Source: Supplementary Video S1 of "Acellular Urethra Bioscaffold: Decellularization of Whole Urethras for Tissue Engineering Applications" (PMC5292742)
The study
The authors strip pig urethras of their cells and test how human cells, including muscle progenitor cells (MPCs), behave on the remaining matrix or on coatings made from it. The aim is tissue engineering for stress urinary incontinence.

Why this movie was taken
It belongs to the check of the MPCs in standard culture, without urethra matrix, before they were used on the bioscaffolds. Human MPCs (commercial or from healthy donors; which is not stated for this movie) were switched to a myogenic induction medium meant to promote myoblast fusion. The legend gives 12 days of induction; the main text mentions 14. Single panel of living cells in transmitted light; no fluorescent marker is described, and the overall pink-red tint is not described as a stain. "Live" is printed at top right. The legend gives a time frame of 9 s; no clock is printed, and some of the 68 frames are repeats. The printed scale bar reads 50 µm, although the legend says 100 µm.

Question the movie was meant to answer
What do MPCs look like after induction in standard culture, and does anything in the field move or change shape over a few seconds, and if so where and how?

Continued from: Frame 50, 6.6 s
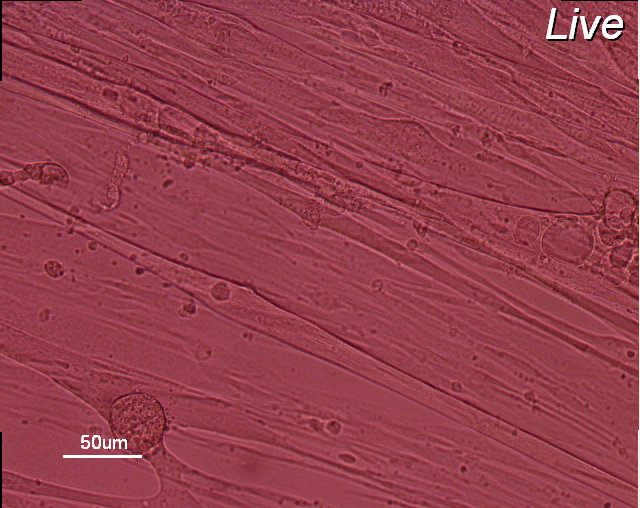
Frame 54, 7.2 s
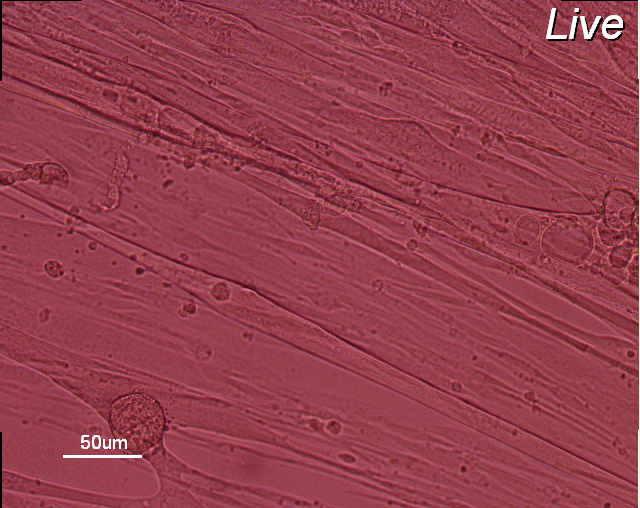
The strap cell rests after its eighth twitch and pulls again by 7.2 s. Through 6.9 s its kink holds the recoiled position, so calcium is probably low and passive tension is setting the cell's shape. By 7.2 s the kink looks smoother and lies about 3 µm farther along the cell toward the far end. The round body over the strap and nearby debris stay still. The return stroke is not yet visible, but the shift is well beyond what the resting cell shows.

The pull follows the last by about 1.0 s, longer than the recent gaps of 0.6 to 0.8 s, so the firing is only approximately regular. The shift is smaller than the last two. Less calcium release could explain that, but so could a pull caught on its way up, so this is not evidence of fatigue.

The bundle's two ends shift by about 0.2 to 0.4 µm with the strap, and the spread cell under the rounded granular cell by about 0.3 to 0.4 µm.

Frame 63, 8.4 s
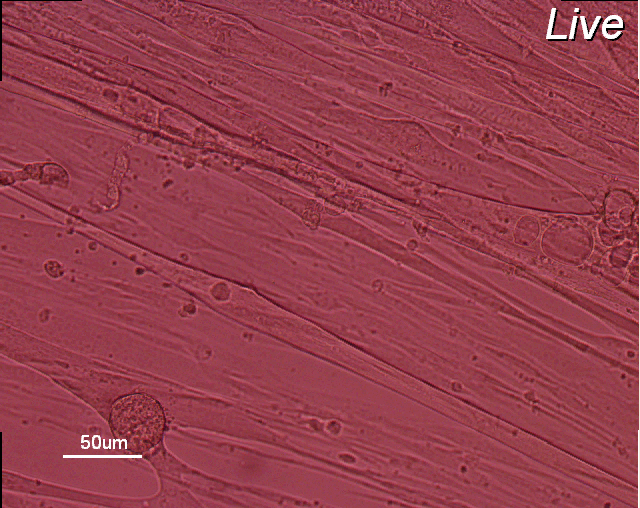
The strap cell keeps working through this interval, with two more strong pulls. The pull seen at 7.2 s grows to about 4 µm by 7.3 s and lets up only slightly by 7.6 s. By 7.7 s the kink has been drawn to about 5 µm. It springs back almost to rest by 8.0 s, is pulled about 5 µm again by 8.2 s, and has come a little more than halfway back by 8.4 s. The round body over the cell stays still throughout.

The first two of these pulls run together without a full relaxation between them, and the last follows only about 0.4 s later. Firing has therefore quickened, and the cell has probably been triggered again before its calcium was cleared, so that one pull builds on another. In other work contracting human myotubes reach fused contraction at lower stimulation rates than muscle fibres do [PMC4545874], which suits this overlap. The return by 8.0 s shows that it is not a contracture.

The bundle and the spread cell under the rounded granular cell follow each pull in step, by about 0.4 to 0.6 µm at most.

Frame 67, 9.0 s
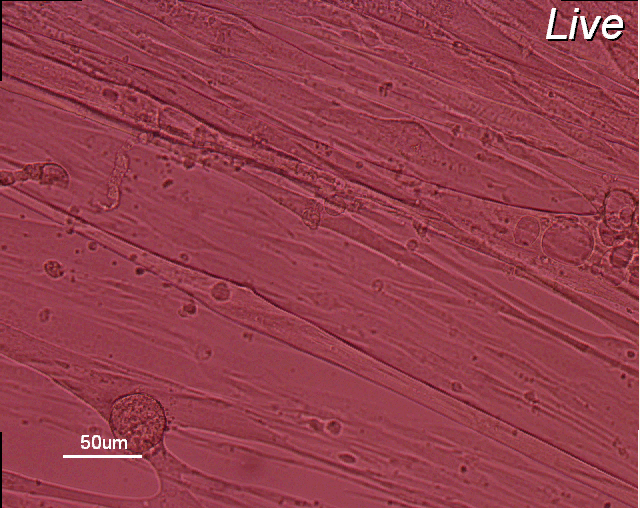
The strap cell finishes relaxing from its last pull and then rests to the end of the movie. At 8.4 s its kink is still about 2 µm from rest, by 8.6 s it is back, and it stays there to 9.0 s beside the still round body. Calcium is probably low again and passive tension sets the cell's shape. The rest visible here, about 0.4 s, is no longer than earlier pauses, so it does not show that firing has stopped.

Over the whole movie this cell makes eleven pulls, two of them partly merged, at gaps of about 0.4 to 1.3 s, with the shortest gaps and largest pulls in the second half. The quick, reversible pulls and the return to resting length favour a myotube with working contractile machinery, but neither fusion nor sarcomeres are shown, and an attached cell outside the field could still be pulling. The vacuolated bundle and the spread cell under the rounded granular cell shift in step with every pull by about half a micrometre or less, while the thin cells between them and the strap hardly move. Strong contraction is confined to the strap, but the activity may be shared.

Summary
Human muscle progenitor cells in myogenic induction medium have formed a layer of long, aligned cells, and one broad strap cell, probably a myotube, twitches repeatedly. In muscle generally, depolarisation releases calcium, myosin pulls on actin, and calcium reuptake lets the cell relax. None of these steps is imaged here. During each pull, the strap cell's kinked edge slides about 2 to 5 µm (by the printed bar) along its axis toward the end away from the beaded remnant. It then recoils, probably by passive tension between its anchored ends.

Pulls are seen at about 0.3, 1.5, 2.5, 3.4, 4.1, 4.8, 5.6, 6.2, 7.3, 7.7 and 8.2 s, on average one every 0.8 s. The pulls near 7.3 and 7.7 s partly merge, and the largest pulls, about 5 µm, fall after 5.5 s. The cell returned to nearly the same resting shape after all the others, without visible fatigue or contracture, and rested from 8.6 to 9.0 s. Repeated and partly refreshed frames make all timings approximate, and a twitch between 0.4 and 1.0 s could have been missed. The vacuolated bundle and the spread cell under the rounded granular cell moved in step with the strap, by about half a micrometre or less.

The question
After induction, the progenitors are mostly long, thin and parallel, with a broad strap cell, a vacuolated bundle and a rounded granular cell among them. The strap cell moves most: its kink, adjoining edge and granules shift along its axis and back, usually within about 0.5 s, while the round body over it and nearby debris stay still, excluding stage drift. Eleven pulls, and the recoils after them, show this. The bundle's two ends shift slightly toward each other at the same moments, and the spread cell shifts opposite to the strap, whereas the thin cells between hardly move. The movie answers the motion question clearly for this field. It only partly identifies the cells: multinucleation and sarcomeres are unproven, contraction by an attached cell outside the field is possible, and no uninduced control is shown.

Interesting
First, the strap's contents slide toward one end during every pull, and the kink moves about 1 µm farther than a granule beyond it. Shortening is therefore probably concentrated inside the strap beyond the kink, since a tug on that end would be expected to move the granule at least as far. The direction is well supported, its cause less so. Wider, faster imaging with particle tracking, then α-actinin and nuclear staining of the same cell, could decide.

Second, the strap fires nearly regularly, and distant neighbours move with it without a visible lag. Cultured human myotubes without nerves typically do not contract spontaneously [PMC7909653], although some media allow it [PMC11371365], so the repetitive activity is notable. Rat myotubes in culture can fire together, perhaps through incomplete fusion [PMC5095645]. Electrical coupling here is a guess: a shared mechanical pull outside the field could do the same. Longer calcium imaging with original timestamps, with sodium channels blocked by tetrodotoxin and with gap junctions blocked, would test it.

Third, the vacuolated bundle holds clear vesicles up to about 35 µm wide (by the printed bar), near beaded fragments. They may be swollen vacuoles or blebs of degenerating myotubes, or perhaps lipid. This is a guess. Viability, membrane and neutral-lipid dyes, with earlier time points, would separate these.

